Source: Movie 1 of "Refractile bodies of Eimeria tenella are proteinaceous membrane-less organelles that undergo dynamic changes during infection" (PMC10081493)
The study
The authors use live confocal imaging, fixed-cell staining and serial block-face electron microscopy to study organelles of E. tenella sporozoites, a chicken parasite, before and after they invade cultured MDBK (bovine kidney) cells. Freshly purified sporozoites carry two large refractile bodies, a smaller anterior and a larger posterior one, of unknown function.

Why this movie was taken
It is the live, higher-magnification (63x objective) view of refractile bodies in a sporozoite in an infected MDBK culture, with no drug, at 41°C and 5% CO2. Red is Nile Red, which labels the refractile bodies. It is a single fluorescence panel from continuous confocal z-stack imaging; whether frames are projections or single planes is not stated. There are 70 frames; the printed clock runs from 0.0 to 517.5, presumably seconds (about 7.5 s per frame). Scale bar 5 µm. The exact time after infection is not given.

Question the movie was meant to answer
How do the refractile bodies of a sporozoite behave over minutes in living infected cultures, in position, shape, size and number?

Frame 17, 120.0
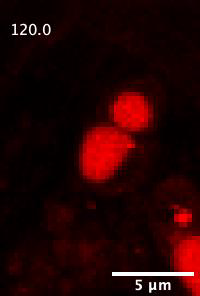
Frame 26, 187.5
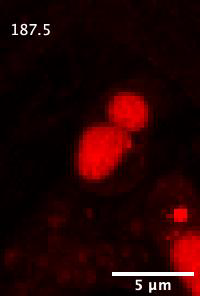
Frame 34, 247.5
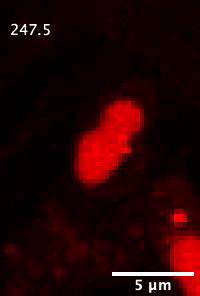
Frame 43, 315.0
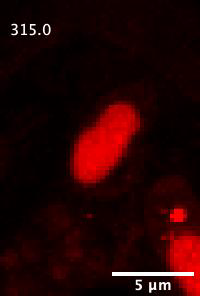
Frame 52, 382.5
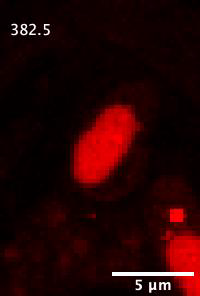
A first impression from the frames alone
Two refractile bodies coalesce into one within about two minutes, without drug. Frames: two bodies separated by a dim seam until about 195 gain a filled junction by about 210, then a broad neck by 247.5, and form one tapered capsule by 315. The smaller body's far end draws back as the neck widens, no seam reopens through 517.5, and nothing is shed. Estimated volume is about the same before and after if the bodies are round in cross-section. Established: fresh sporozoites carry two bodies and later stages can hold one. Inference: the single body arises by merging rather than by loss of one, so any enclosing layers must also have joined. Overlap in depth is unlikely because the shape changes progressively, but it is not excluded.

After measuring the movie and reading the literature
Two refractile bodies merge in an invaded parasite
In one living parasite in an infected cell culture, two large droplet-like bodies become one continuous body over a few minutes, which is the merger that the source paper itself reports.

The observation is real, the merger reading is the best one, and it is the source paper's headline result. The decisive test, passage of a label from one body to the other, cannot be run, and this is one cell of one.

Freshly released Eimeria sporozoites carry a small anterior and a large posterior refractile body. Here the two lie close with a dim seam for about 170 s (0.54±0.03 of the posterior lobe). The seam fills around 186 s and stays at 0.93±0.03 after 315 s. The waist grows from 0.91 to 2.38 µm and the pair shortens from 6.10 to 5.39 µm. Saturation, a bleaching step and a splice are excluded.

Three measurements weaken the case from this movie alone. First, sliding the two pre-merger bodies over each other, in 7 frames, reproduces most of the change: at the final length it gives a waist of 2.0-2.1 µm and volume of 20.6-20.9 µm³, against 2.34 and 21.7 observed. Second, volume is unchanged only to within about 5%: it falls 4.5% at a low threshold and rises 2% at a high one. Third, intensity and area decline by a few percent, partly before merger. None fits loss of a whole body, but overlap is disfavoured here rather than excluded.

The paper supplies the rest. It reports 19 mergers and no dissolution, cites this movie, shows what is probably this event with transmitted light, and finds mostly single bodies in invaded cells by serial electron microscopy. It finds no limiting membrane, so no enclosing layers need to fuse. It also reports actin-inhibitor effects and a link with cell rounding, and argues for a phase-separated organelle.

What is left is small. In this cell bridging is quick, but the waist takes about 143 s (10-90%), and the body is still elongated when the movie ends. The paper quotes 20-40 s, and 9 of 9 printed events show one outline by 18-20 s, so this cell may just be slow. Whether droplet relaxation or a shortening cell drives the late change is undecided, because my cell-length measurement failed. A neighbour at the frame edge keeps two stained objects apart in 70 of 70 frames, but the small one is unidentified.

Raw z-stacks and a photoconverted refractile-body protein would settle merger; the score is low because the finding is already reported.

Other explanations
1. Overlap in depth. About 0.06. For: projection or plane is unstated; the simulation reproduces final length, aspect and nearly the solidity. Against: simulated waist and volume are too small; the seam stays filled to the end; serial EM finds single bodies in invaded cells.
2. Tight contact below resolution without mixing. About 0.04. For: 0.26 µm pixels, no transfer label. Against: waist of 2.3-2.4 µm with no visible seam.
3. Loss or shrinkage of the anterior body. Below 0.01. For: intensity and area decline by a few percent; late anterior lobe intensity is slightly lower, about 190-215. Against: far too small for loss of a body; gradual; begins before merger.
4. Driver of the slow shortening: droplet relaxation or squeezing by a rounding sporozoite. Undecided. My measurement of cell length failed. The paper links merger with rounding and proposes both routes.

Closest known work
PMC10081493 (opened; source, nearest): same event and same conclusion. Left as new: only a neck and shape time course for one cell.
PMC7590826 (opened at refractile passages): one refractile body in each of three E. tenella schizonts at 48 h in MDBK cells; endpoint, no merger.
PMC8613291 (opened at coalescence passages): simulated nucleoli whose coalescence meets a barrier from the chromatin network, with neck growth plotted; an analogue in another organelle.
PMC10434272 (opened): no match for 'refractile'.
PMC11788481 (not opened; abstract opening): simulated condensates can arrest during fusion.
Fayer and Hammond 1969 and others: known only through the source paper.

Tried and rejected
My first argument that overlap would clearly lower apparent volume: the simulation gives only a 4-5% deficit, similar to the threshold effect, so it is withdrawn as strong evidence. Lobe brightness as a test of overlap: a maximum projection would not brighten, so it is dropped. Erosion-based neck width: noisy before contact and undefined after the notch vanishes. Sporozoite length from dim glow: clipped in a check, scattered 8.4-10.3 µm in a check. Neighbour as a negative control: edge-cut, small object unidentified. Searches for another live refractile-body merger returned only the source paper.

